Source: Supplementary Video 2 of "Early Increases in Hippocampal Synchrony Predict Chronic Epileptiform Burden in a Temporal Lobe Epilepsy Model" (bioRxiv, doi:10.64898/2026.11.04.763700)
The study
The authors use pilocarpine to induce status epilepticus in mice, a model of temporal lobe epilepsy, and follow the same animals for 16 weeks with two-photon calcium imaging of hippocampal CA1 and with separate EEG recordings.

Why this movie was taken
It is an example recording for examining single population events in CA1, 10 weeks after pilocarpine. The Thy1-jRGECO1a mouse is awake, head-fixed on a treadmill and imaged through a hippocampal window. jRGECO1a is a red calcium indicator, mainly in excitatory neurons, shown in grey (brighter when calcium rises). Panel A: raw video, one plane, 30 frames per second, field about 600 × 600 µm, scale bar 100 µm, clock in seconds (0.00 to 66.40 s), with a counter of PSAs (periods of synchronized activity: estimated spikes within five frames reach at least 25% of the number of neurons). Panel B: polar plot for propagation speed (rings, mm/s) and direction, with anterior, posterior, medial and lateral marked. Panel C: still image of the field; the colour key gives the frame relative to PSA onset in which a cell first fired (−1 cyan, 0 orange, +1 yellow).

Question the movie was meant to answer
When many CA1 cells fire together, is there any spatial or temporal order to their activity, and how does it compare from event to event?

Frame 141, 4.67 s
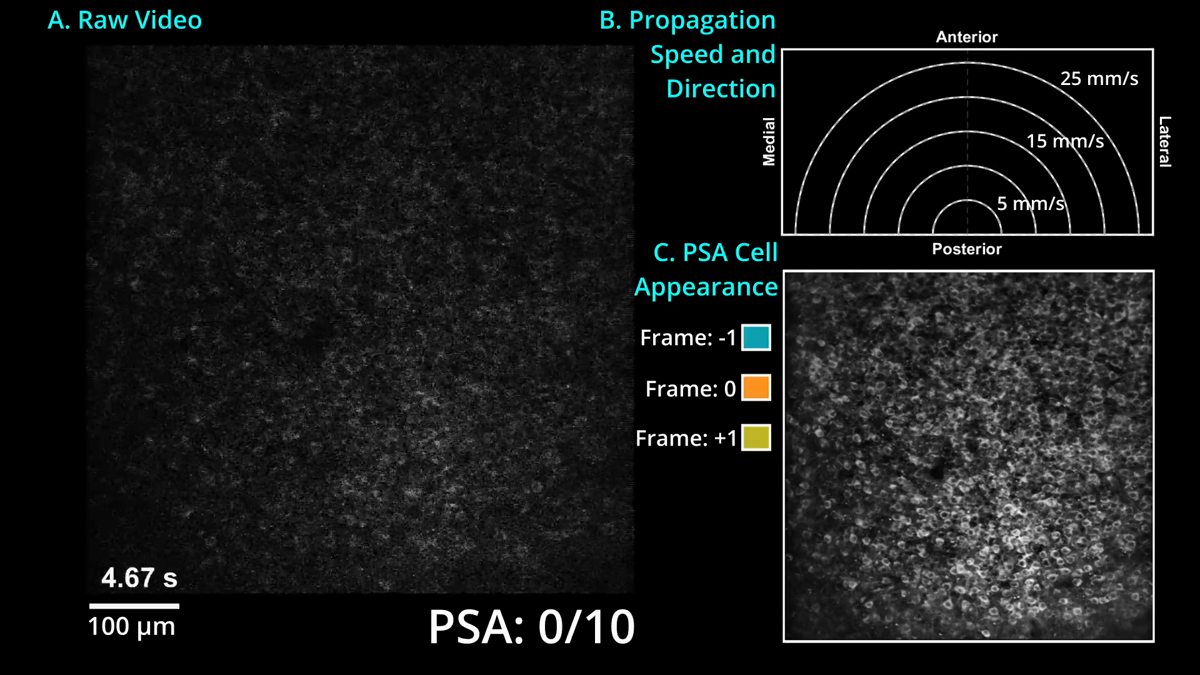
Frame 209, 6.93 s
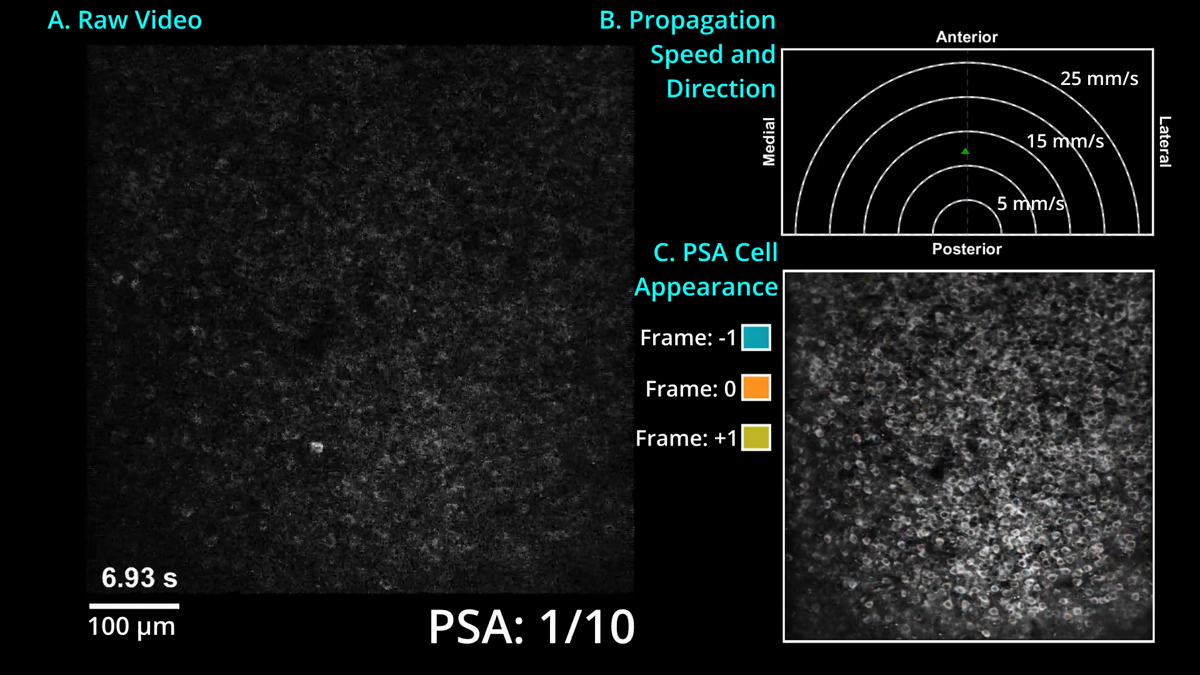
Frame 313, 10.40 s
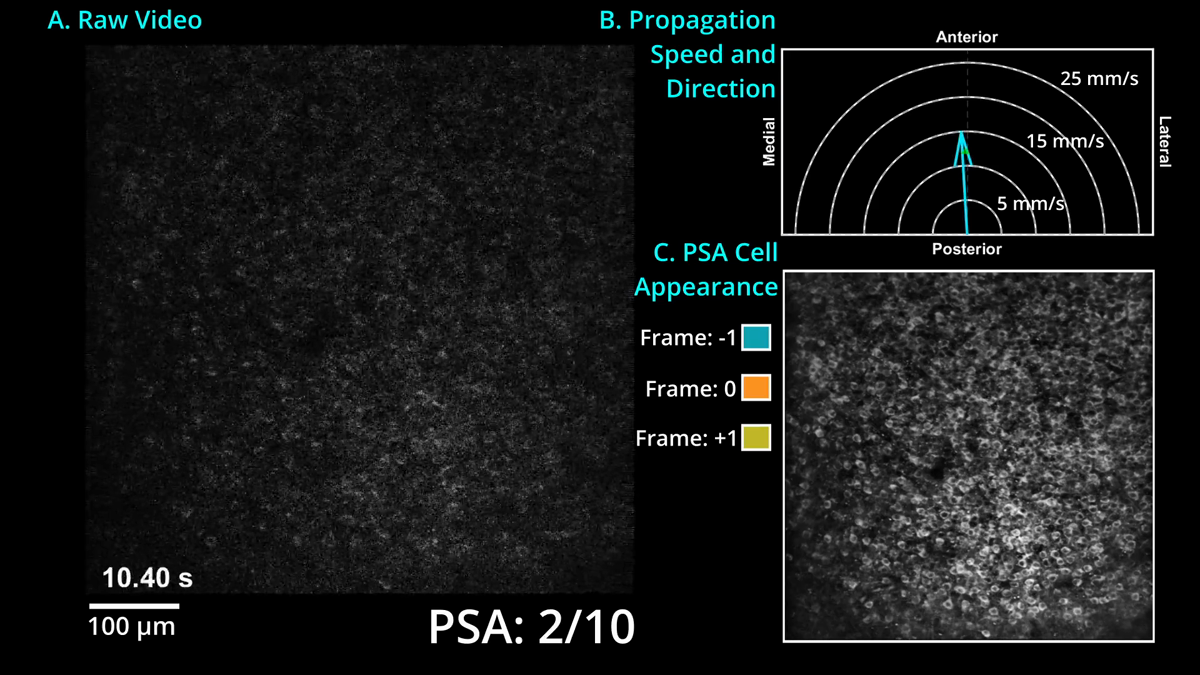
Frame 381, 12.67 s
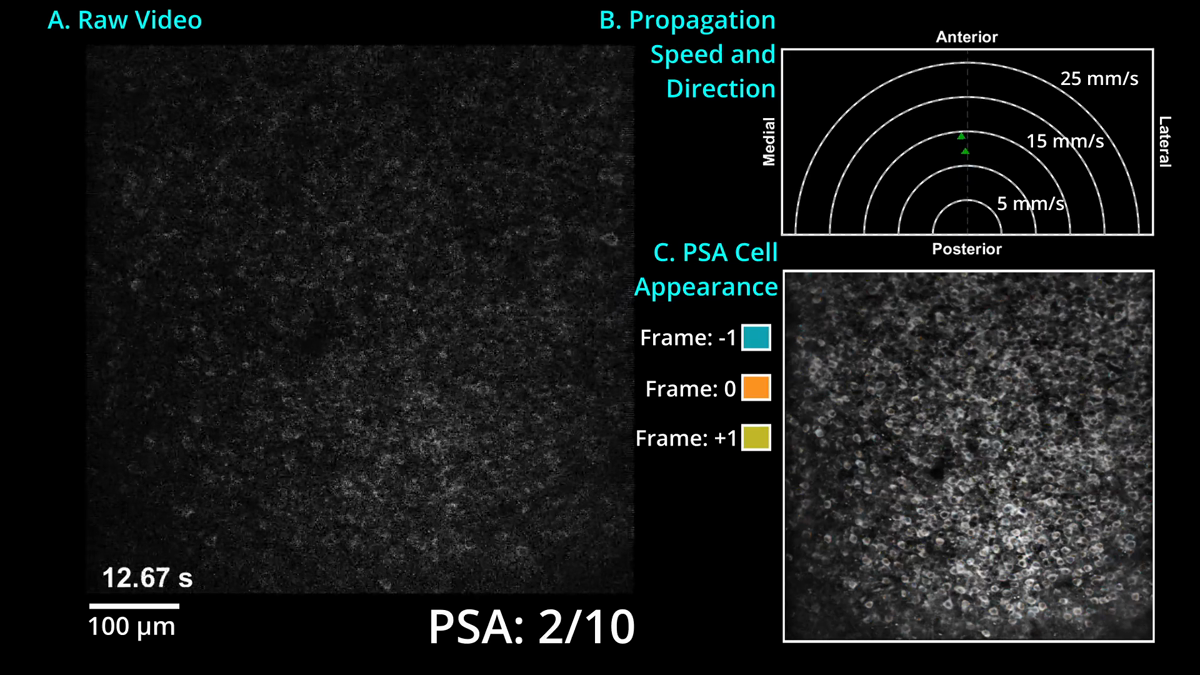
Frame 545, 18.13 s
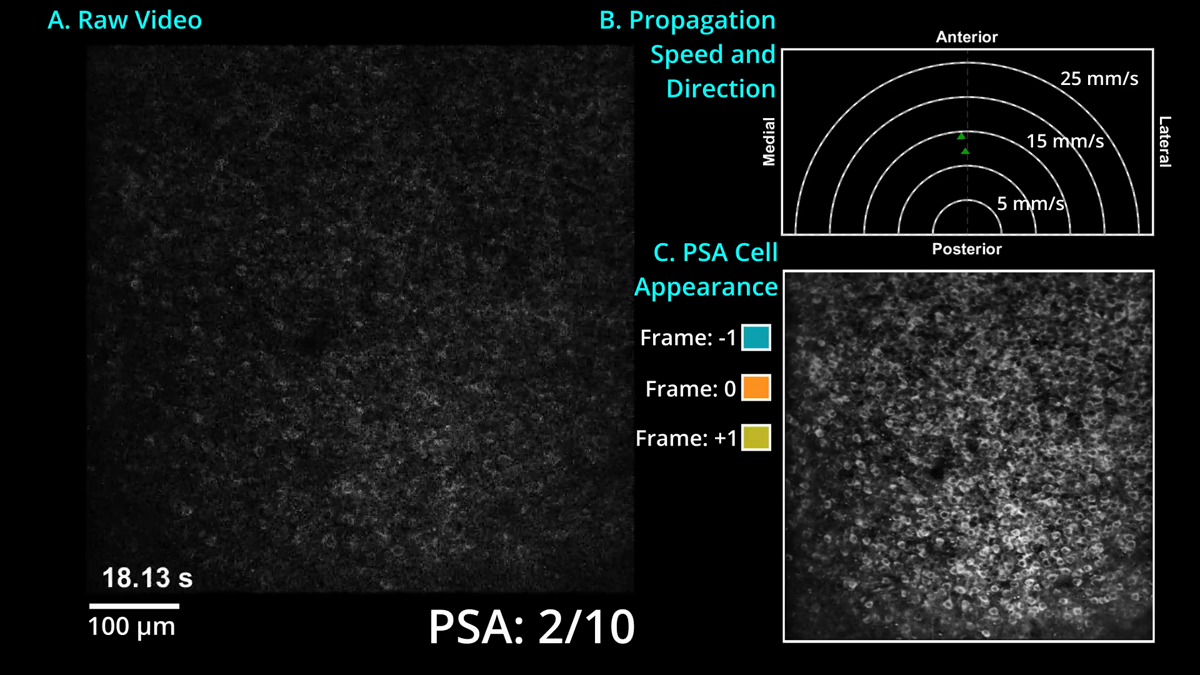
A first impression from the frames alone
Event spacing is more regular than chance triggering predicts, with an apparent dead time of about 3 s. Seen: onsets near 4.7, 10.4, 18.2, 23.0, 30.2, 37.7, 43.6, 54.1, 57.5 and 61.6 s give gaps of about 5.7, 7.8, 4.8, 7.2, 7.5, 5.9, 10.5, 3.4 and 4.1 s. Their mean is about 6.3 s and coefficient of variation about 0.35, whereas a memoryless trigger would give a value near 1. With the same total time, nine random gaps would all be at least 3.4 s with a probability of about (1 - 9*3.4/56.9)^8, roughly 0.2%. This corrects note 20, which called chance enough. Inference: a recovery process of a few seconds, in CA1 or upstream (for example synaptic recovery in CA3), combines with variable triggering. The calculation is post hoc on one clip, which may have been chosen for its event density.

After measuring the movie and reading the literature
Large CA1 bursts rarely follow each other quickly
In one epileptic-mouse recording the ten field-wide hippocampal bursts are spaced more evenly than chance, but another recording from the study has bursts 0.5–2 s apart, so there is no general 3-s silent period; in these two late-stage recordings no large burst followed a large burst within 3 s.

Ten times in 66 s almost the whole CA1 field lights up, and the reader's timing is right. Raw field brightness shows exactly ten events with nine gaps of 3.4–10.4 s, CV 0.34; memoryless triggering would give spacing this even in about 1 of 1,000 samples. The largest bump between them is about 4% of a typical event; no jump or copied frame was found. The detector needs only five frames between events.

The proposed dead time does not hold generally. In the two other dense sessions, 10 of 23 gaps (week 7) and 29 of 35 (day 3) are under 3 s, down to 0.53 and 0.40 s. This meets one of the reader's refutation conditions; the other, exponential intervals, is not met.

Regularity does repeat at week 7: CV 0.50 for 24 events, 0.40 for the 16 largest. There, 0 of 15 gaps between consecutive large events are under 3.2 s, and that floor is the same for any size cut from 40 to 95; of events directly following a large one, 5 of 6 small ones but 0 of 9 large ones came within 3.2 s. Times read by eye from Fig. 2c extend this to 0 of 26 gaps over 140 s. At day 3 the floor is absent: 6 of 12 gaps between events above 40 are shorter.

So the claim I keep covers two chronic recordings, possibly from one animal: after a large burst, no second large burst came within about 3 s. Recovery of the network is a plausible cause, not shown. Against it, burst size does not track waiting time (rho 0.02 and 0.34, p=0.12), and large bursts can follow small ones after 0.5–0.7 s. A rule that larger bursts precede longer gaps (rho 0.90 by peak) falls to 0.37–0.65, p 0.06–0.33, when area replaces the undersampled peak. A slow outside rhythm fits the spacing too. No field potential accompanied the imaging, so cause, site and mechanism are untested.

The paper plots event trains (Fig. 2c, Supp. Fig. 2) but I found no interval analysis in the passages and imaging figures checked. Its EEG examples, recorded on other days in the other hemisphere, include both a regular train and close pairs. Interval regularity in epileptic hippocampus has been studied in human slices (PMC9037954), and periodic discharges and recovery in slices and a model. What is left as new is a cell-resolved, awake example with a size dependence. Hazard analysis by burst size across all 200-s sessions would decide it.

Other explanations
(1) Absolute network dead time of about 3 s, as proposed: contradicted as a general rule in 2 of 2 other dense sessions (10 of 23 and 29 of 35 gaps under 3 s); could hold in the week-10 session alone, about 10%. (2) Slow rhythmic drive (GABA waves, arousal, locomotion, entorhinal input) pacing large bursts, without recovery: spacing alone cannot exclude it; no LFP or treadmill data, about 25%. (3) Chance plus post hoc choice in an excerpt chosen for a figure: nominal P 0.001–0.002 weakens, but a second recording repeats the low CV; about 10%. (4) Detector or edit artefact: minimum separation 0.17–0.33 s, no missed event, no splice; about 2%. (5) 'Bigger burst, longer next gap': main movie peak rho 0.90, p=0.001, n=9, but peak is undersampled; areas give rho 0.65 (p 0.06), 0.58 (p 0.10), late tail 0.37 (p 0.33); week 7 rho 0.34, p=0.11; day 3 rho 0.34, p=0.045. A lead only. (6) Measurement bias: prominence of an event on a decaying tail is reduced, which could hide a close large event; but small events 1.5–2.5 s after large ones peak at about 80–85 against 140–160 on the plotted trace, so they are really smaller.

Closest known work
Nearest opened: PMC9037954 (passages). Same: asks how regular interspike intervals are in epileptic hippocampus; interictal-like events are more dispersed than periodic ictal spiking. Differs: human sclerotic slices, field potentials. PMC10615848 (opened, passages): periodic interictal events in slices, intervals 2–4 s or 15–20 s, with GABA waves proposed as pacemaker; same time scale, and rival 2. PMC6005638 (opened, passages): model in which bursts end by synaptic-resource depletion and ions relax between bursts; cites Staley 1998 (not opened; the recovery account is recalled). PMC13370894 (opened by word search, no match). Abstracts only: PMC3799238 (40% of human units fire less after discharges), PMC8838088 (rat intervals between sporadic spikes 3.56–35.38 s), PMC6731539 (kainate mice). Left as new: cell-resolved, awake CA1 example of semi-regular bursts, with a floor between large but not small events in two recordings. My searches found no such analysis.

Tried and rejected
Missed small events inside the gaps: none field-wide. Splices or copied frames: none found. Detector-imposed spacing: too short. 'Size predicts next gap': strong with raw peaks only. 'Size grows with waiting time': rho 0.02 main, rho 0.34 p=0.12 week 7. Size-cut dependence in week 7: floor holds for cuts 40–95 (0 of 11–16 gaps under 3.2 s), fails at 35 (2 of 17) and below (8–10 of 21–22). Same test at day 3: fails for cuts 15–45; cuts >50 leave only 3–5 gaps, too few. Baseline, day 1, week 6, week 13: peaks mostly small fluctuations, not used.

